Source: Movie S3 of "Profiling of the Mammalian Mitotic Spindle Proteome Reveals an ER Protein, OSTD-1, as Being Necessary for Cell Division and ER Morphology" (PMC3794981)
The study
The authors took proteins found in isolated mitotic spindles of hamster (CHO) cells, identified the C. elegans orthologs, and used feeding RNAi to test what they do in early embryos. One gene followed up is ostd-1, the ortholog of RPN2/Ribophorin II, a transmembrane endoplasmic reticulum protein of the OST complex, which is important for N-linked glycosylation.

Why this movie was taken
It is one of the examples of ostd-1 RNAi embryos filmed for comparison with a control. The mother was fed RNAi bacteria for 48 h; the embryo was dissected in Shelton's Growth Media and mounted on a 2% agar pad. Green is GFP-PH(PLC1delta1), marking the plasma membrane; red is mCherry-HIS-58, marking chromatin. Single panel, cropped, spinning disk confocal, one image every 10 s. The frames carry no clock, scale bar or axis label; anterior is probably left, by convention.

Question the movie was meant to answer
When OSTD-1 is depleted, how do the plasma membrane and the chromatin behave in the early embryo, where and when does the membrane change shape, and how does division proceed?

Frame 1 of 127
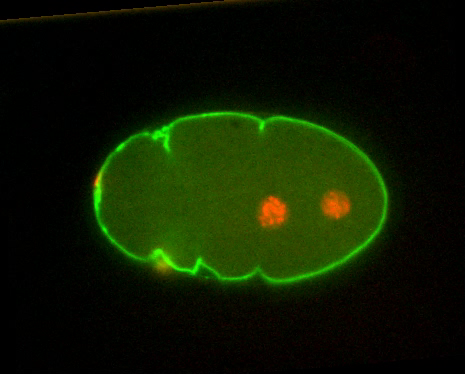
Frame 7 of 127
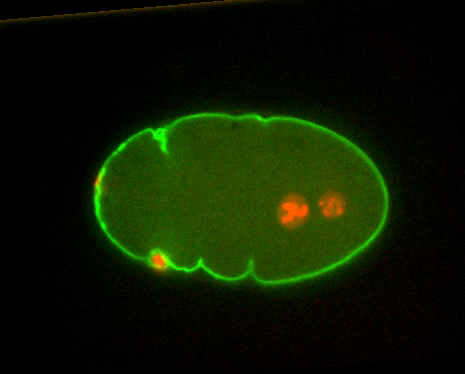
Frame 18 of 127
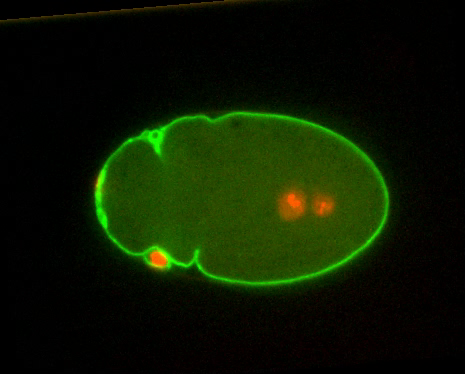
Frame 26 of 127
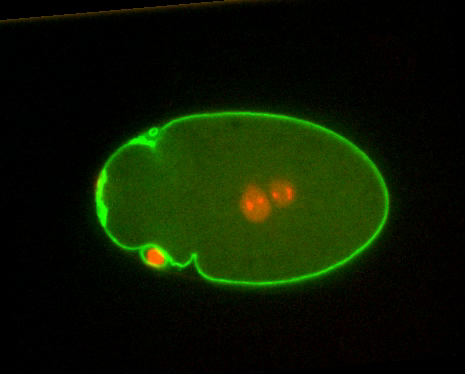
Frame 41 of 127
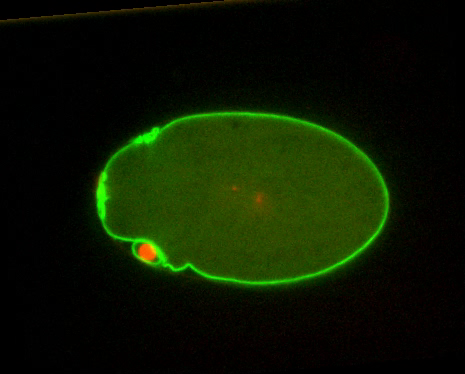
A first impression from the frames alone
An anterior membrane fold outlasts pseudocleavage, nearly flattens, then becomes a long sheet travelling posteriorly through AB. GFP-PH shows a tangled inward fold at frame 1, a flush clump by frames 41-65, and a new inward sheet from about frame 73 that lengthens into the two-cell stage while its base moves toward the AB-P1 boundary. Over frames 73-86 the concave flank around the clump also fills out to a smooth convex outline. The fold may therefore deepen partly because the surface on each side expands outward and presses its walls together, as well as through inward pulling or cortical flow. According to the notes, the control has no such fold. Stored membrane, adhesion to the eggshell and late cortical flow are all possible causes.

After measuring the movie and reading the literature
Old membrane fold stretches as its mouth slides
In one worm embryo depleted of OSTD-1, a membrane fold already present before the first division nearly flattens, then becomes a long sheet during and after that division, mostly because its mouth slides backward along the surface while its inner end moves much less.

The lengthening fold is real, but was seen in one of two membrane-labelled ostd-1 RNAi embryos, in one optical plane. No flow measurement, cortex marker, z-stack or shell label is available, so what drives it is untested.

A tangled fold sits on the anterior flank from the first frame. It shortens from 39 px to about 11 px by frame 55, persists as a flush clump, and then becomes a sheet of 60 px by frame 104. Three thresholds agree. The movie jumps at frames 51-52 and 113-114, probably refocusing, and the growth lies between them.

The sheet lengthens mostly at its mouth. Between frames 71 and 104 the base moves about 48 px toward the AB-P1 boundary and the tip about 18 px. Tip position also shifts at the second jump, so its true motion is uncertain. Nearly half of the base travel follows furrow closure, and the base later retreats slightly.

The first reader proposed that swelling flanks press the fold shut. Overall concavity hardly changes and the outline shifts only a few pixels. Instead, at frames 67-79 a new outer line covers the clump and encloses a small pocket, whose inner wall then fades. That pocket is too narrow to tell its content from blur. A second anterior pocket in the same embryo, beside the polar body, widens enough to read: its signal equals cytoplasm, not the dark outside, and its inner sheet is brighter than its outer line. I therefore favour a cytoplasmic lobe spreading over the AB surface, with the sheet as the double membrane between, at about even odds. One speckle anterior of the base stays still while the base moves on, but it is a single speckle. Anterior dimming began too early, and recovers too much after refocus, to be good evidence. Convergence of the fold and furrow bases keeps equator-directed flow a strong rival; drift of an oblique fold through focus also remains.

The control shows no anterior fold between pseudocleavage and AB division. The other RNAi embryo has clumps and puncta but no such sheet.

The source paper reports anterior aggregates in 16 of 17 embryos, extra furrows in 11 of 17, and an extra furrow that lengthens after cytokinesis; Figure 3A k-o shows this fold throughout. What remains new is modest: in this embryo the "extra furrow" predates mitosis and lengthens mainly by travel of its base. Known ectopic anterior furrows and pulled invaginations differ in direction or form.

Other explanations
(a) Passive drag by equator-directed cortical flow, about 25%. FOR: both bases converge during cytokinesis, and polar surface expansion with flow into the ring is documented (PMC6063732). AGAINST: nearly half the base travel follows closure; one speckle just anterior does not flow. My texture correlation found zero shift everywhere but never detected a moving case, so it counts neither way.
(b) A fixed oblique fold drifting through the focal plane, about 12%. FOR: single plane, faint signal below the tip, tip shifts at the 113-114 jump. AGAINST: base 198 to 199 px across that jump; smooth motion between jumps; new outer line at frames 67-79.
(c) An ectopic furrow constricting inward, as the paper's word "furrow" implies, about 8%. FOR: onset with cytokinesis. AGAINST: the structure exists from frame 1, and the base moves about 48 px against about 18 px for the tip.
(d) Other, about 5%, including microtubule-pulled invaginations, which are thin, centrosome-directed and posterior-enriched (PMC2924899).
Stored membrane and eggshell adhesion are compatible with any of these and untested.

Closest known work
Nearest: PMC3794981 (source, opened): same embryo, anterior aggregates and a lengthening extra furrow; left as new are that the fold predates mitosis, lengthens mainly by base travel, and lies beside membrane-bounded pockets.
PMC6063732 (passages opened; eLife 2018): polar surface expands and cortex flows into the ring during first cytokinesis; same timing and direction, but no folds reported in the passages seen.
PMC9799973 (passages opened): ectopic anterior furrows with posterior spindles or ZYG-9 depletion; driven by anterior-directed flow, whereas this base moves posteriorly.
PMC2924899 (passages opened): PH::GFP invaginations; thin, centrosome-directed, posterior-enriched.
PMC3653792 (passages opened): OST knockdown affects secretion, eggshell permeability and cytokinesis; no anterior fold in the passages seen.
PMC6391022 (search abstract only): blebs inflated by cytoplasmic inflow in zebrafish germ cells.
PMC6053242 (search abstract only): model of eggshell constraint and pseudocleavage.

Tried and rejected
Whole-flank hull deficit: too blunt, no clear change. Windowed texture correlation for flow: zero shift everywhere, no moving positive case, uninformative. Wide-window top-furrow trace jumped between lines; replaced by a follower in arc coordinates. Second-speckle track jumped. Trace at frame 114 failed; later frames are from checks. Normalised inner-band values late in S1 and S2 are unreliable, so frames and maps are used there. Integrated clump brightness: rejected for saturation. Polar-body interior minimum as a dark reference: rejected because the box includes outside pixels. Corrected from the first draft: a mistaken remark on PMC6063732, an unclear age statement in the furrow rival, and base and tip now compared at the same frames.

